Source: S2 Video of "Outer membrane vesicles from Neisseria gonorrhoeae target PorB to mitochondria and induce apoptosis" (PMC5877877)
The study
The authors purify outer membrane vesicles (OMVs) released by the bacterium N. gonorrhoeae, add them to cultured macrophages, and examine where the vesicle proteins go and how the cells and their mitochondria respond.

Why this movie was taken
It is the vehicle control, with PBS added instead of OMVs. The cells are bone marrow-derived macrophages from wild-type C57BL/6 mice, kept at 37 °C and 5% CO2. It is a single panel, bright field overlaid with three fluorescent colours: TMRM (red) reports mitochondrial membrane potential; a caspase-3/7 substrate (green) reports activity of these apoptotic caspases; Draq7 (blue), a DNA dye that cannot cross intact membranes, marks dead cells. Epifluorescence microscope, 10x objective, one frame every 30 min for 48 h. The printed clock (hours:minutes) runs from 00:00 to 48:00. Scale bar 100 µm.

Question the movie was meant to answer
Without OMVs, do cell shape, number, and the red, green and blue signals change over 48 h, and if so, when and in which cells?

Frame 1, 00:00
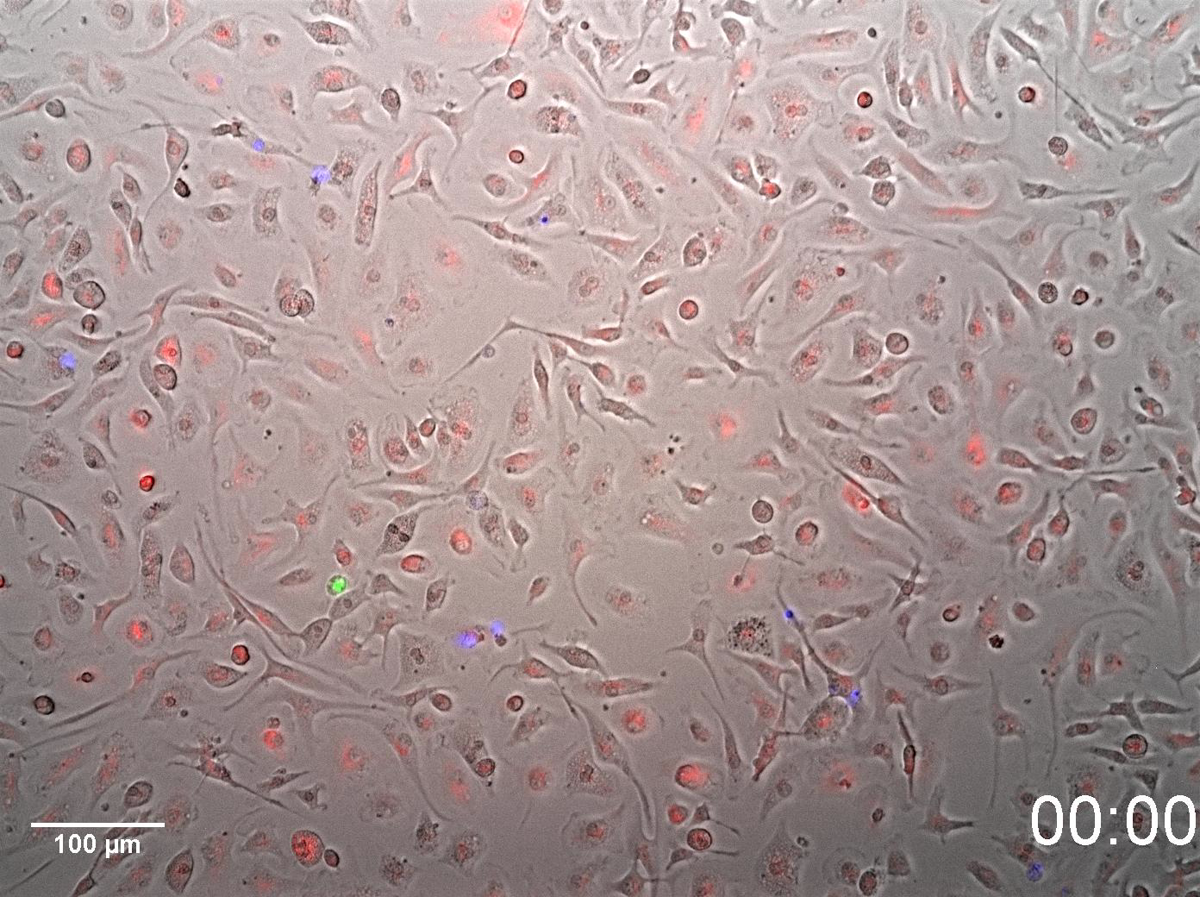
These are bone marrow-derived macrophages, long-lived, adherent phagocytes that crawl, engulf debris and sense bacterial products. Their respiring mitochondria pump protons across the inner membrane, and the resulting voltage draws in cationic TMRM. If that voltage collapses, TMRM leaks out. If outer-membrane damage releases cytochrome c, caspase-3 and -7 are activated and cleave the fluorogenic substrate; once the plasma membrane fails, Draq7 reaches the DNA. The three probes can therefore separate loss of mitochondrial potential, apoptotic execution and loss of membrane integrity. With PBS instead of vesicles, this culture sets the baseline for how macrophages fare over 48 h from culture, dyes and repeated illumination alone.

At the start, the population is mostly alive and well attached. Many macrophages are spindle-shaped with long processes, others are broadly spread with granular cytoplasm, and a minority are round, which could mean mitosis, loose attachment or dying. TMRM gathers around the nuclei of most cells, so their mitochondria are polarized; its brightness varies, and thicker round cells may look brighter simply because of their depth. One cell clearly has active caspase-3/7, and eight or nine scattered Draq7-positive sites mark dead cells or their remnants, probably left from preparation and plating.

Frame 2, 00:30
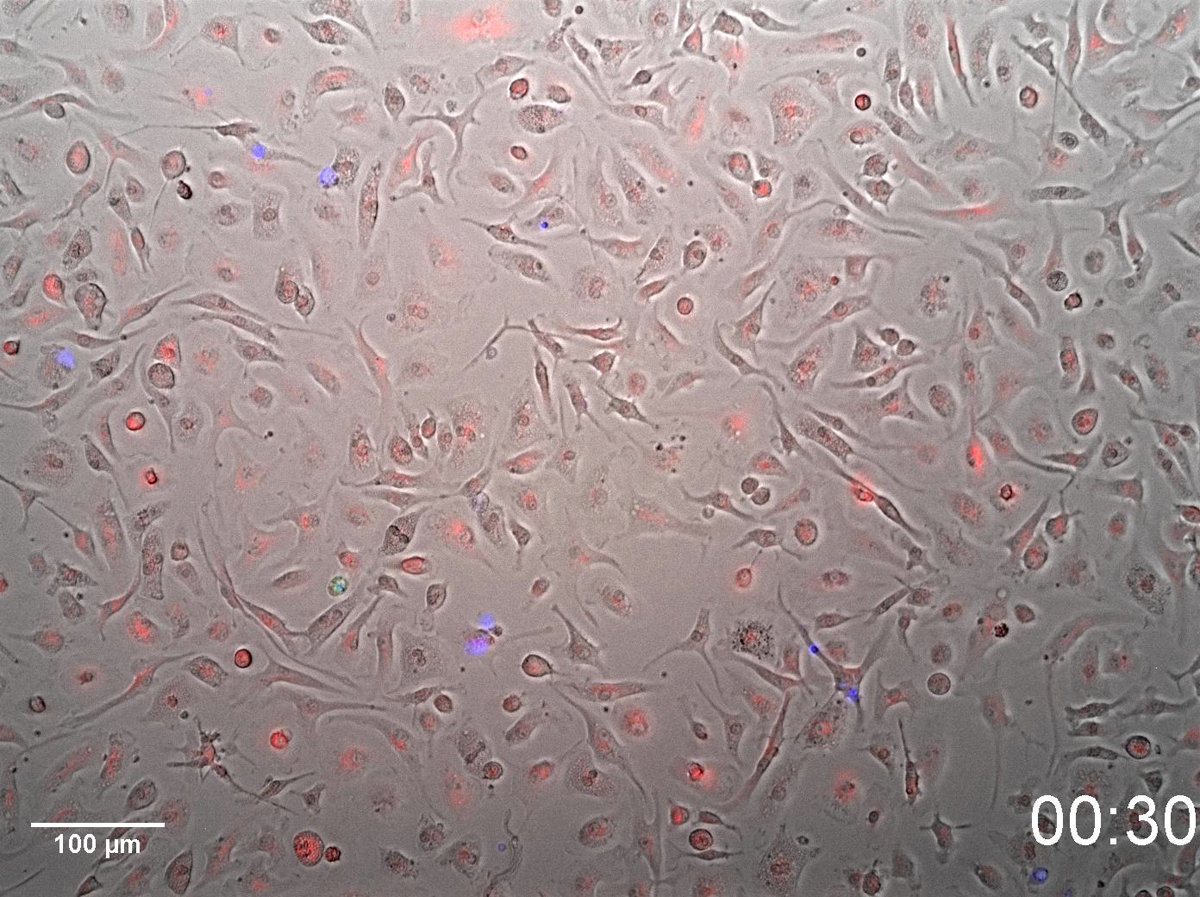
The culture is turning over normally, with some macrophages apparently dividing while one dies. Two round cells present at the start have each been replaced by a touching pair of smaller round cells, as expected after cytokinesis. A nearby stellate macrophage has pulled in its processes and rounded up, still without caspase or Draq7 signal, so it is probably entering mitosis. Macrophages grown from bone marrow are known to proliferate when supplied with M-CSF (PMC7378060).

The caspase-3/7-positive cell has dimmed and now takes up Draq7, so its membrane has failed after apoptotic execution; the cleaved dye has probably leaked out.

A Draq7-positive remnant has moved about 30 µm along a macrophage's process toward its cell body, suggesting capture and inward transport of dead-cell debris, though engulfment itself is not resolved. Elsewhere, macrophages shift and reshape while most keep TMRM, so mitochondria remain polarized.

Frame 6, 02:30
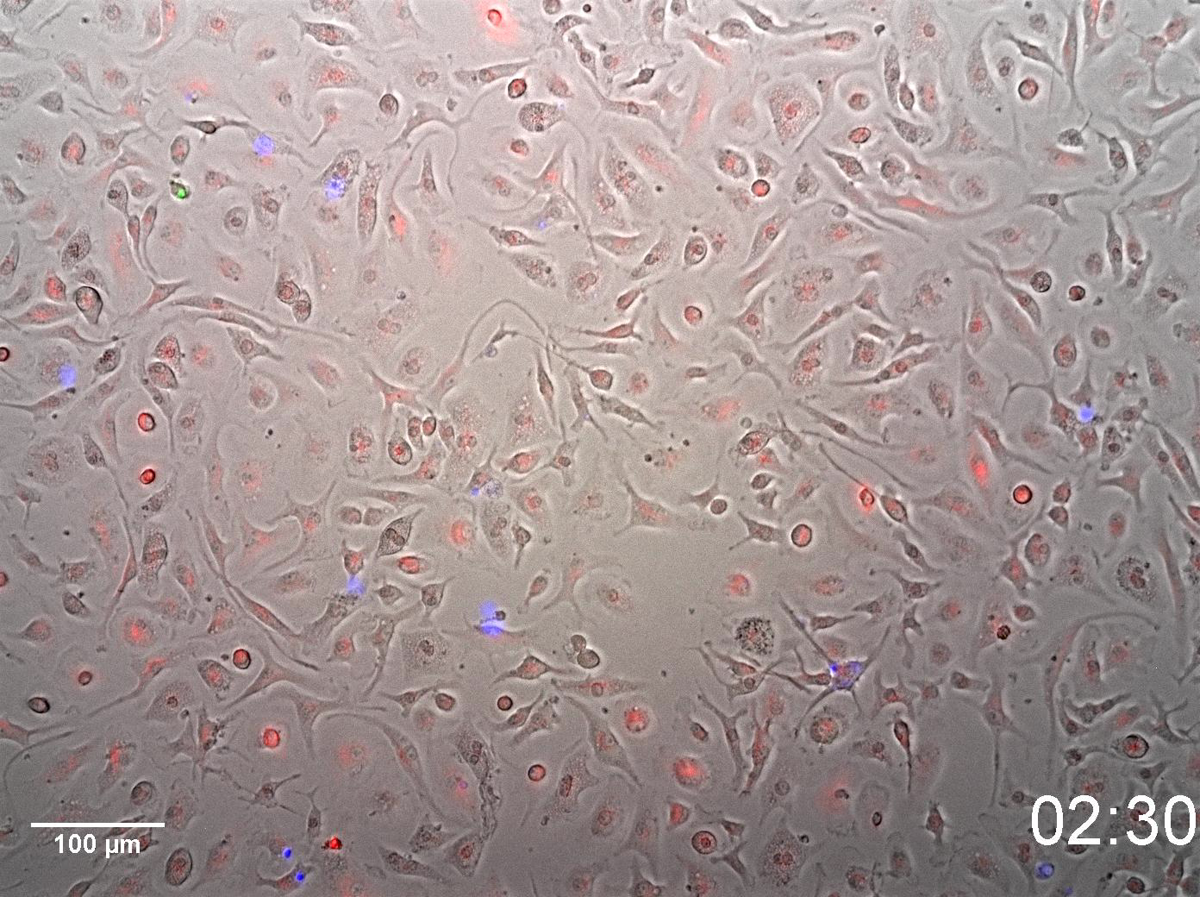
Turnover continues in a mostly healthy population. A round macrophage without caspase or Draq7 signal became a touching pair by 01:00, and its products soon spread. Another rounded by 02:00 and was replaced by two small cells by 02:30, so mitosis does explain part of the rounding.

Two macrophages died abruptly. A large round cell still polarized at 01:00 had lost TMRM and filled with Draq7 at 01:30, and by 02:00 its remains were two compact Draq7 bodies, each at a different neighbour. Another round cell, polarized at 01:30, was a Draq7 body amid debris at 02:00. No caspase signal was caught in either, so they lysed directly or ran through apoptosis between frames. By contrast, a small dark round cell showed caspase-3/7 activity faintly at 01:30 and clearly from 02:00 and still excludes Draq7, placing it before membrane failure.

The earlier Draq7-positive remnant reached the stellate macrophage's cell body by 01:00 and stayed there as several spots while the host kept its shape and TMRM. Such Draq7 most likely marks engulfed debris, not a dead host.

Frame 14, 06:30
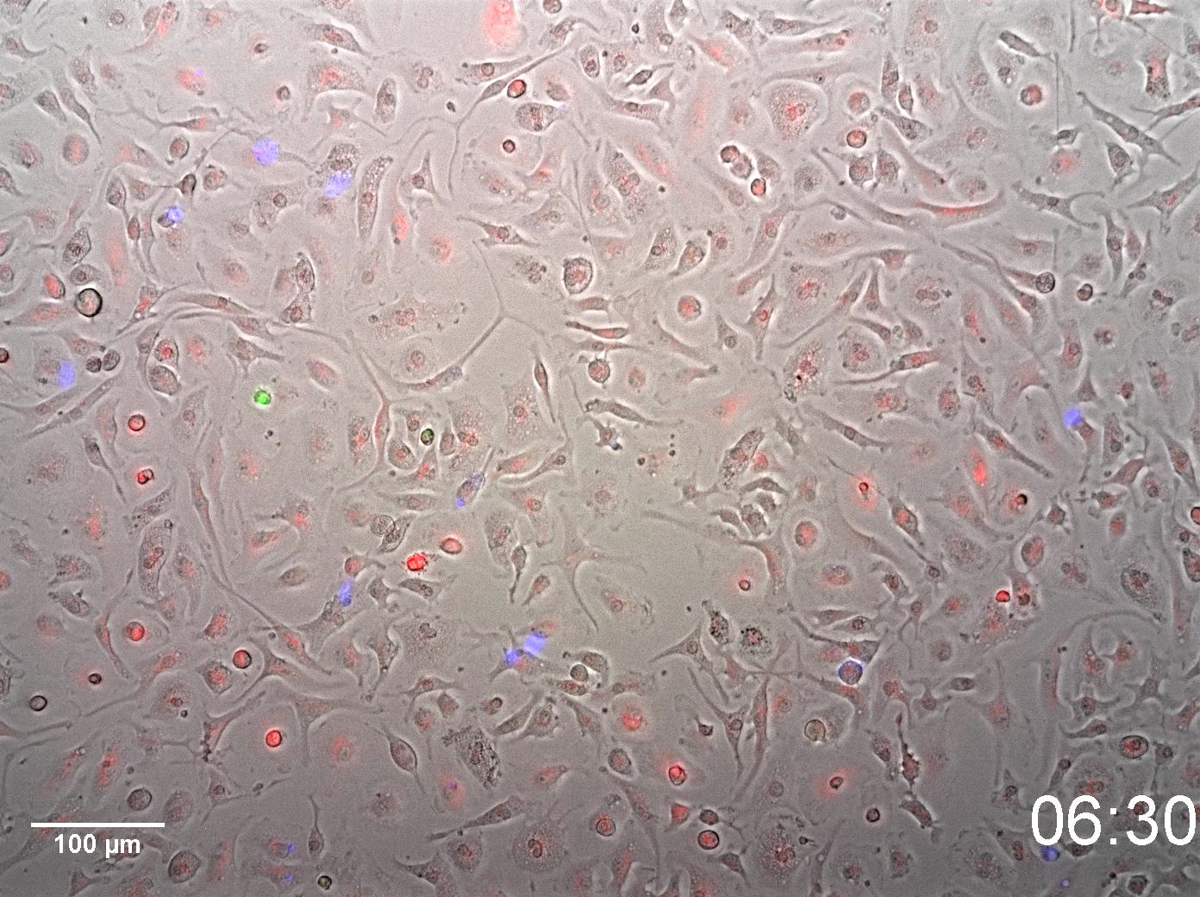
Isolated macrophages are going through intrinsic-type apoptosis, and the order of steps is now visible. Two cells about 125 µm apart were compact and intensely TMRM-positive at 04:00; one had lost that signal by 04:30 and the other by 05:00. The first became caspase-3/7-positive at 05:00 and brightened since, the second faintly from about 06:00, and both still exclude Draq7. Near the lower edge, a third compact cell, TMRM-bright until 02:30 and dark by 03:30, carries a faint caspase signal from about 04:30. The bright phase probably reflects shrinkage packing polarized mitochondria together. Depolarization before detectable caspase activity fits outer-membrane permeabilization upstream, although the substrate may report activation late. A lobed TMRM-bright cell at 06:30 may be entering this sequence. The earlier caspase-positive cell kept its signal through 03:00 and was Draq7-positive at 03:30, so its membrane failed about two hours after activation.

Proliferation apparently continues: a large round cell at 04:30 was replaced by a pair at 05:00. The debris-laden stellate macrophage stayed spread until 05:00 but is now round; without caspase signal, mitosis or early death are both possible. Most other cells remain spread and polarized.

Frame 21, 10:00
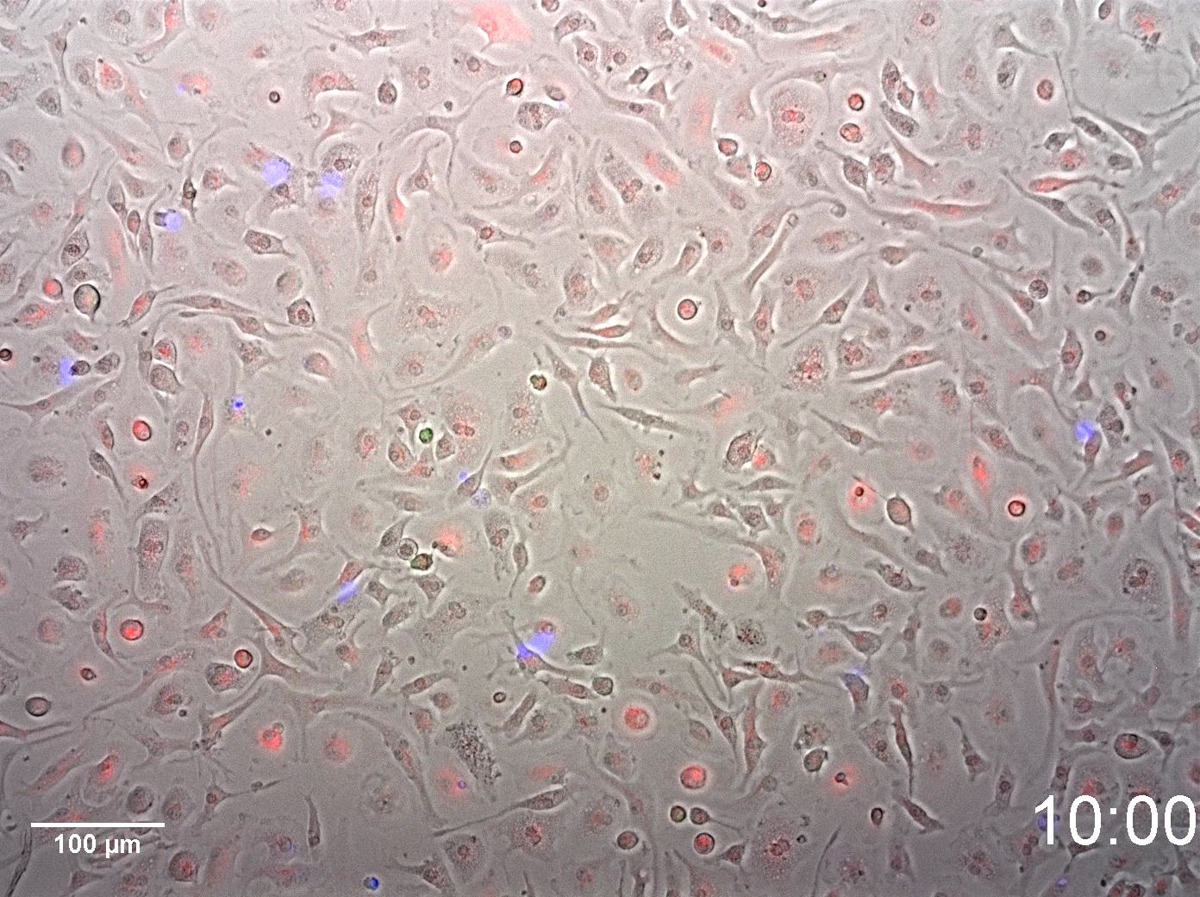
Apoptosis remains confined to scattered macrophages, and their timing varies. The brighter caspase-3/7-positive cell kept its signal through 08:30 and was Draq7-positive at 09:00, about four hours after activation. Its corpse then shifted about 20 µm and by 10:00 lies over a TMRM-positive neighbour, so efferocytosis is likely. The dimmer cell still excludes Draq7 after roughly four hours, so the two-hour delay seen earlier is not a general rule. Near the lower edge, the compact cell that lost its potential by 03:30 became strongly caspase-positive by 08:00 and is Draq7-positive at 10:00.

The lobed cell did depolarize, losing TMRM between 07:00 and 07:30, and has since carried only a faint caspase signal. Another compact, TMRM-bright cell lost its signal between 08:30 and 10:00, without clear caspase or Draq7 signal. Both support mitochondrial collapse before strong caspase activity.

The debris-laden macrophage began respreading by 07:30, still carrying its Draq7 material, which argues against early death; whether it divided is unclear. Another macrophage has just rounded up without caspase or Draq7 signal, possibly for mitosis. Most others remain spread and polarized.

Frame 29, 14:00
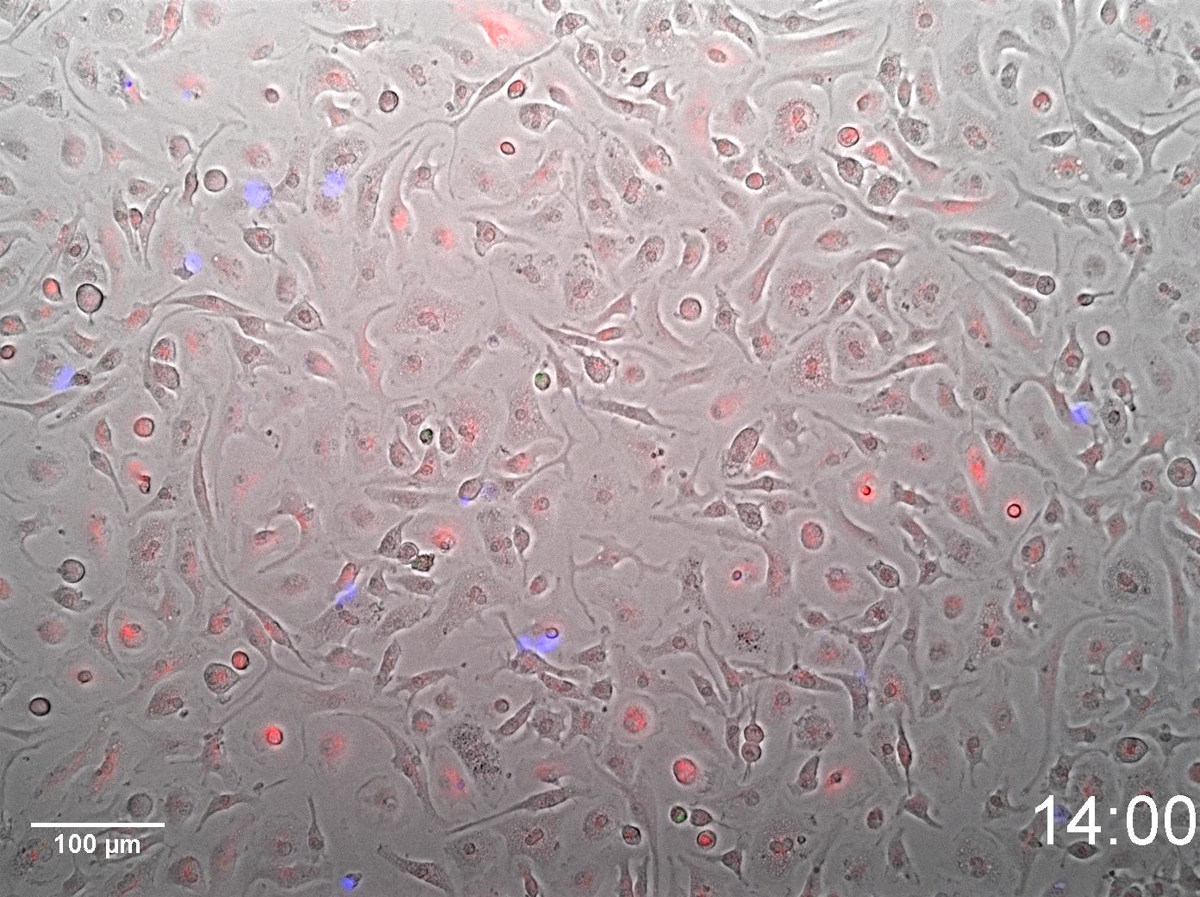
Proliferation and isolated death continue side by side. A large round macrophage without caspase or Draq7 signal was a touching pair by 10:30, and its products then flattened. Two more rounded cells are each a pair at 14:00, so most brief rounding here is probably mitotic. One large round cell, however, has stayed rounded for all four hours without either death signal; it may be arrested or poorly attached.

Three more macrophages activated caspase-3/7, each as or after TMRM fell. Two compact ones show it weakly from about 10:30 and still exclude Draq7. The third lost TMRM by about 11:00, had a small caspase-positive spot by 12:00–13:00 and Draq7 at 13:30; at 14:00 it has broken up, its Draq7 body against a TMRM-positive neighbour. The corpse that reached a TMRM-positive macrophage by 10:00 shrank and faded there until almost gone at 13:30, as expected of phagosomal digestion. The long-lived caspase-positive cell has dimmed but still excludes Draq7.

A TMRM-bright spindle cell relocated over 120 µm between 10:30 and 11:30, trailing a thin tether, then retracted and rounded. Such speed suggests tail release and recoil as well as crawling. Most macrophages remain spread and polarized.

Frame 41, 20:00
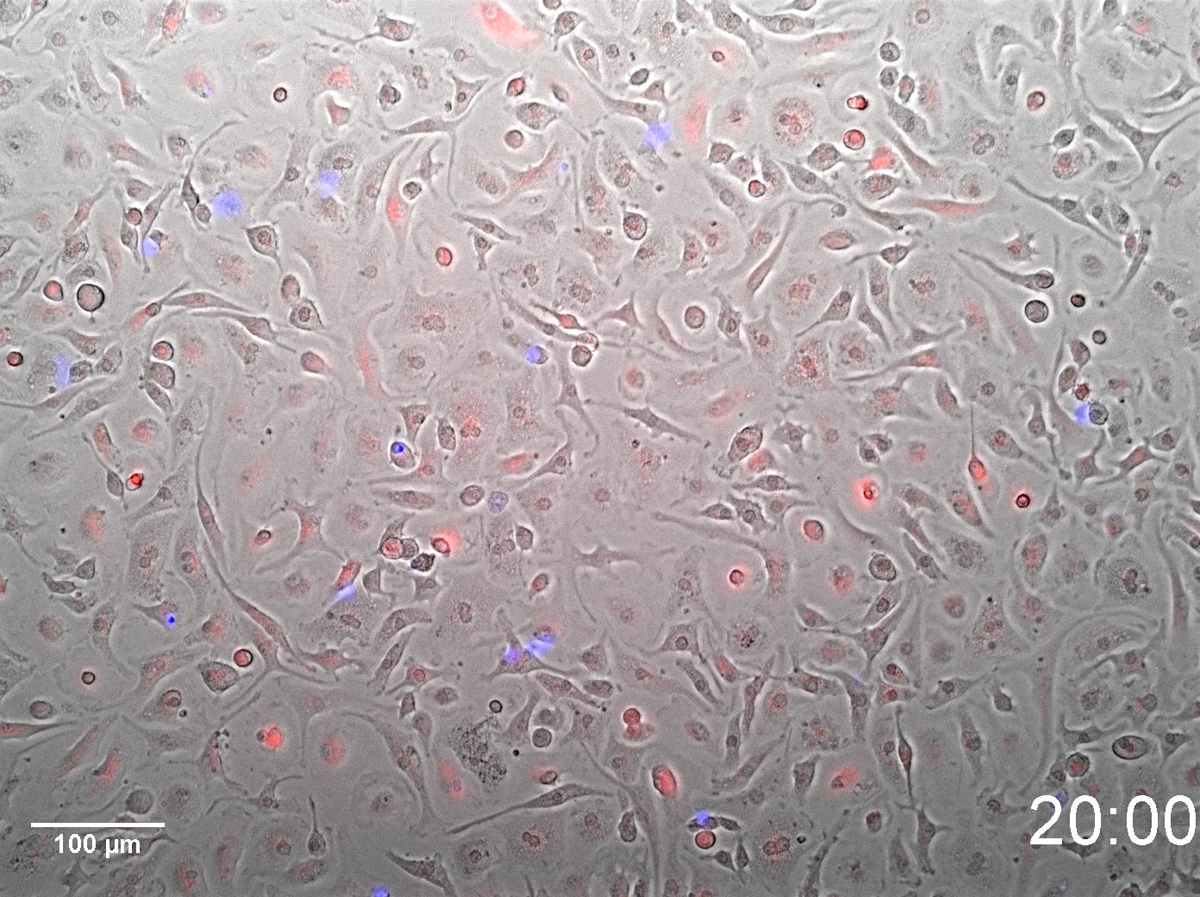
Three macrophages with active caspase-3/7 have reached the last step of apoptosis, each flaring just before its membrane failed. Two brightened about fourfold between 14:00 and 15:30 and were Draq7-positive at 16:30. The long-lived one had almost lost its signal by 15:30, flared at 16:00–16:30 and was Draq7-positive at 17:00, more than ten hours after activation. They peaked in different frames, so this is not imaging fluctuation; a late burst of caspase activity or easier substrate entry through a weakening membrane could explain it. Their close timing may be chance.

The long-lived cell's corpse is apparently efferocytosed: it shifted to an adjacent oval macrophage by 18:00 and has lain within that outline since 19:00. Two other cells died with no caspase phase caught. A spread cell polarized at 14:00 was Draq7-positive at 14:30. A flattened cell that had dimmed by 18:30 had a Draq7-positive nucleus at 19:00, and by 19:30 a compact Draq7 body lay in an adjacent TMRM-positive macrophage.

A TMRM-rich macrophage is now a touching pair, probably dividing, while a large rounded cell still shows neither death signal. Most others remain spread and polarized, with no wave of death.

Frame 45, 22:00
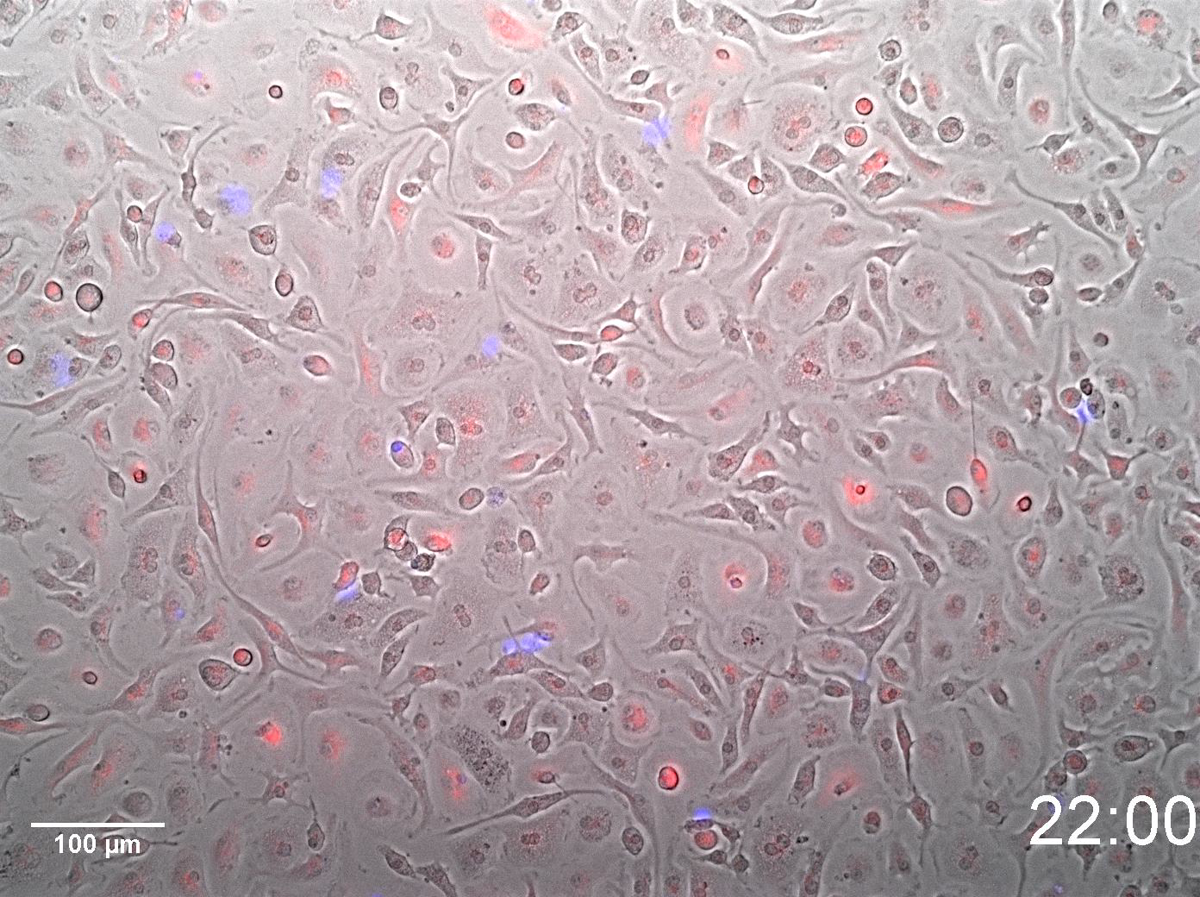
Clearance of corpses and re-spreading of living cells dominate this interval, with no clear new caspase-3/7 activity. The compact Draq7 body that reached a TMRM-positive macrophage at 19:30 has stayed in that cell, fading from 21:00 to a diffuse trace at 22:00 while the host keeps its shape and TMRM; this fits degradation of DNA inside a phagosome better than drift. The corpse in the oval macrophage stays within that cell, paler, which also supports uptake. Another Draq7 body moved about 30 µm in the first hour, perhaps carried by a macrophage.

Several rounded macrophages have flattened and kept TMRM, so their rounding was reversible. The TMRM-rich pair, two separate round bodies at 20:30, had become one continuous spread outline by 21:30. Cytokinesis may have regressed to leave a binucleate cell, or the border between flattened daughters may be unresolved. Other cells have newly rounded without death signals, including a TMRM-bright one; mitosis or early apoptotic shrinkage could explain this.

The background in the TMRM channel rises field-wide, so it is not a gain in mitochondrial potential.

